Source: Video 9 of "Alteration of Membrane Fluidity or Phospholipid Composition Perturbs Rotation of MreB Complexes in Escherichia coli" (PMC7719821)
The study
The authors film fluorescently tagged MreB, a bacterial actin belonging to the peptidoglycan-synthesizing Rod complex, in live Escherichia coli, and test how membrane phospholipids, membrane fluidity and peptidoglycan synthesis relate to its behaviour.

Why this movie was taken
It belongs to a test of overproducing MurG, an enzyme of lipid II (peptidoglycan precursor) synthesis, from a plasmid. The file order suggests wild-type cells (strain RU1558) carrying the MurG plasmid; the partner movie would be cells lacking anionic phospholipids. This assignment is inferred, as the file has no caption. Green is MreB-msfGFP. Single panel, cells on an agarose pad of M9 medium. The printed number runs from 0 to 120, most likely seconds, probably in steps of 10 s (the interval stated for another figure); some frames are repeats. No scale is given.

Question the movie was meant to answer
Where is the MreB signal in the cells, and does its position change over time, and if so how and how fast, when MurG is overproduced?

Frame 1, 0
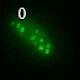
The signal comes from MreB, a bacterial actin that polymerizes with ATP into short filaments on the inner face of the *E. coli* cytoplasmic membrane. Known work shows that these filaments align roughly around the cell's circumference and organize the Rod complex, whose RodA and PBP2 insert new peptidoglycan into the side wall. Wall synthesis in turn drives the patches around the cell, so their motion reports on active elongation. MurG makes lipid II, the precursor this machinery consumes, at the membrane's inner face. Overproducing MurG, here probably in wild-type cells, asks whether changing this step alters where MreB assembles or how it moves.

At time 0, MreB is assembled into about nine separate patches along an elongated body, probably one rod-shaped cell, though no outline is visible and a stretch with few patches could separate two cells. Patches lie near both ends and on both flanks, rather than gathering into one polar clump. Several are short streaks tilted across the long axis, as expected of circumferential assemblies, though filaments are far below this resolution. The diffuse signal between them probably combines unassembled MreB with out-of-focus patches. A single frame cannot show whether they move.

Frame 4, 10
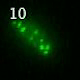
MreB patches have begun to move, mostly across the cell rather than along it, as expected if Rod complexes are inserting wall around the circumference. Neighbours go opposite ways: the two patches nearest one end shift toward one flank, while two mid-cell patches and the one nearest the other end shift toward the opposite flank. Drift of the whole cell would carry them all together, so it cannot explain this pattern. One patch between mid-cell and the far end does not move at all. It lies only about a third of the way from the long axis to the flank, where sideways travel would show, so its assembly is probably paused.

The largest steps are roughly a sixth of the apparent cell width in one interval. If the cell is about 1 µm wide and the clock counts seconds, that is on the order of 10 nm/s, near the lower end of the 10–40 nm/s reported for Rod complexes in *E. coli* (PMC7089770).

One mid-cell streak dims and shrinks while patches near an end brighten, and the whole-cell signal falls by only about 1%, so bleaching is not the cause; rotation out of focus or filament turnover could explain it. MreB stays distributed along the body.

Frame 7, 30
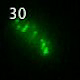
MreB keeps travelling around the cell's girth, with neighbouring patches still moving independently, as expected if each Rod complex follows its own wall synthesis. Of the two patches nearest one end, the outermost moves toward one flank while its neighbour moves toward the other. Near the opposite end, two bright patches also move in opposing directions, and one merges with the patch closest to that end. Sliding past or over one another would produce this, without any fusion of filaments.

The third patch in from the first end steadily lengthens into a transverse streak: its inner edge stays put while the other advances. It probably contains several short filaments, some moving and some paused, although polymer growth is possible. The flank patch near mid-cell fades stepwise until it is lost, by disassembly or by rotation out of focus.

One patch has not moved since clock 10, so the cell is not drifting. Net shifts of roughly a fifth of the cell width in 20 s (if the clock counts seconds) fit the earlier ~10 nm/s estimate.

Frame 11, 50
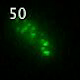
MreB assemblies keep circling the cell, and one of them stops. The bright patch in the far half, on the move since the start, has by clock 40 covered about two fifths of the cell width, crossing the midline at about 10 nm/s if the scale and clock assumptions hold. It then holds its place to clock 50. It halts only about halfway from the long axis to the flank, where sideways travel would still show, so this is probably a real pause, perhaps because its wall synthesis stalled. In other *E. coli* work, the synthase PBP2 switches between moving and immobile states (PMC7089770).

The long transverse streak extends further, then resolves into separable parts: a small leading spot lies further toward one flank, while the remainder, itself dimming, stays behind. This favours moving and paused filaments over one growing polymer, though breakage of a longer bundle is possible. A faint patch between the streak and mid-cell brightens, either assembling or rotating into focus, and with the mid-cell patch it moves toward the opposite flank.

Near the far end, the merged signal resolves into separate patches, so overlap rather than fusion explains it. Circumferential motion therefore continues under the presumed MurG overproduction; whether its speed is altered needs a control.

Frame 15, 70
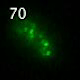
MreB keeps moving around the girth, but patches in the half nearer the first end now run together rather than in opposition. Several of them, including the mid-cell pair, shift toward the same flank, while the bright patch in the other half remains paused and its neighbours nearest the far end edge the opposite way. A pivot of the whole cell does not fit: it should move patches more the farther they lie from the still patch, yet the dim ones close to the first end shift less than those near mid-cell. The largest shift is roughly a quarter of the cell width in 20 s, still of order 10 nm/s under the earlier assumptions.

The streak near the first end fades to a faint remnant by clock 60. A spot now visible at its place moves with the others toward their shared flank; it could be a piece of the streak that reversed or a separate assembly. Meanwhile one mid-cell patch brightens. Bleaching alone cannot explain both changes; filaments may be disassembling and assembling, or rotating out of and into focus. The broad patch at the far end resolves into a bright spot with a dimmer companion, probably separate assemblies. MreB therefore remains distributed along the body, with moving and paused patches side by side.

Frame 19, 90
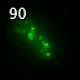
MreB keeps travelling around the girth, and patches in the half nearer the first end continue toward the same flank. A faint patch at the opposite flank moves inward and becomes a bright, compact spot. Brightening while it moves inward suggests circumferential travel carried it into focus, although added polymer could contribute. The small patch nearest the first end fades as it advances, either leaving focus or disassembling.

In the bright pair in this half, the leading patch advances and then stalls, while the one behind keeps a steady pace and closes on it, so each assembly moves on its own. The steady one covers about a fifth of the cell width in 20 s, again near 10 nm/s under the earlier assumptions.

The bright patch in the other half is still paused, now for about 50 s. It lies about halfway between the long axis and the flank, where a roll of the cell would carry it visibly, so rolling does not explain the shared direction of the others. The far-end spot loses its companion and, if anything, edges the same way as the first-half patches.

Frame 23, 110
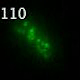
MreB assemblies keep travelling around the girth, again mostly toward the same flank, including the far-end spot, which dims as it shifts. The mid-cell patch moves inward from the opposite flank over both intervals and becomes brighter and more compact. Its net shift, just under a quarter of the cell width in 20 s, still fits roughly 10 nm/s under the earlier assumptions.

The bright patch in the far half stays nearly still, although the mid-cell patch started about as close to that same flank. Rolling of one rigid cell should have moved both similarly, so this again argues against a roll, unless these are two cells. Independently driven Rod complexes, some paused, fit better.

Near the first end, a barely detectable spot brightens after clock 100 as it moves inward, while the bright pair closer to mid-cell loses about a third of its peak signal. Travel through the focal plane or filament turnover could explain both. MreB remains distributed along the body.

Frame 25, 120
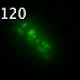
MreB assemblies keep moving around the girth through the last interval. The patch nearest the first end, the mid-cell patch and the dim far-end spot continue toward the flank that most patches have favoured since clock 70, by up to about a tenth of the cell width in 10 s, still of the order of 10 nm/s under the earlier assumptions. The bright patch in the far half remains almost where it stopped at clock 40. A small patch that partly overlaps it may edge the other way, but the shift is too small and the two signals too blurred together to count as opposing motion. The pause beside moving neighbours remains the better evidence for separately driven Rod complexes.

In the half nearer the first end, the elongated cluster resolves into a compact bright patch and a separate spot beside it. Movement of overlapping filaments or turnover could explain this.

Over the whole record, MreB stays spread along the body, with moving and paused patches, while the total signal falls by about a fifth, probably through bleaching. Circumferential motion therefore persists under the presumed MurG overproduction, but only a matched control could show whether its speed changed.

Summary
MreB polymerizes into short filaments on the inner face of the membrane. In *E. coli*, other work shows that peptidoglycan insertion by the Rod complex drives these filaments around the cell. MurG makes lipid II, the precursor for that insertion, so MreB motion is an indirect readout of wall synthesis.

Here, MreB forms separate patches along an elongated body, probably one cell, from clock 0 to 120. By clock 10 patches move mainly across the cell, with neighbours going opposite ways. A bright patch in the far half crosses the midline from clock 0 to 40, then stops and stays nearly still to the end. A patch near the first end lengthens into a transverse streak by clock 30, splits by 50 and fades by 60. From about 50 to 120 most moving patches head toward one flank, and the far-end spot dims. Patches brighten and fade throughout, through filament turnover or travel across the focal plane. The whole-cell signal falls by about a fifth, so bleaching probably adds to the dimming but cannot explain the brightening.

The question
The movie answers this partly. MreB lies in patches near both ends, on the flanks and at mid-cell, without gathering at a pole (clocks 0, 30, 70, 90 and 120). Its position changes between 10-unit steps, mostly around the girth. Opposing neighbours at 0–30 argue against drift, and the bright patch that stays still from 40, well away from the cell edge, argues against rolling. Shifts of about a fifth to a quarter of the apparent width in 20 units, and two patches followed for 40 and 70 units, suggest roughly 8–12 nm/s if the cell is 1 µm wide and the clock counts seconds. Sister movies of the paper print minutes and seconds in 10 s steps, which supports the clock. Published Rod-complex speeds in *E. coli* are 10–40 nm/s (PMC7089770). In the presumed partner movie, patches keep their spacing to about a pixel over the same time, so the travel seen here is not produced by the recording. The movie cannot show whether MurG changed location or speed: it has one field, no matched cell without the plasmid and an inferred genotype.

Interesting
1. Patch directions shift from opposed to mostly shared from about clock 50. Chance among few independent complexes is likely; local coupling is possible, while a pivot or roll of the cell fits poorly. Confidence is low. Tracking many patches beside a fixed wall or outer-membrane marker would separate these.

2. One patch moves for 40 units, then pauses for about 80, and another is still from 0 to at least 50, both beside moving neighbours. They may have lost an active synthase or run out of substrate. Known work finds only about a third of MreB patches in directed motion in rich medium, and fewer in poor medium (PMC5467245), and sees PBP2 switch between moving and immobile states (PMC7089770). Confidence in the stillness is good, in its cause low. Two-colour TIRF imaging of MreB with PBP2 or RodA, with and without mecillinam, would test this.

3. One streak lengthens with its trailing edge fixed, then splits (10–50). This suggests overlapping filaments, some moving and some paused, though growth and breakage of a bundle remain possible. Confidence is moderate. Faster super-resolution imaging or sparse single-molecule labelling could distinguish sliding from polymer growth.

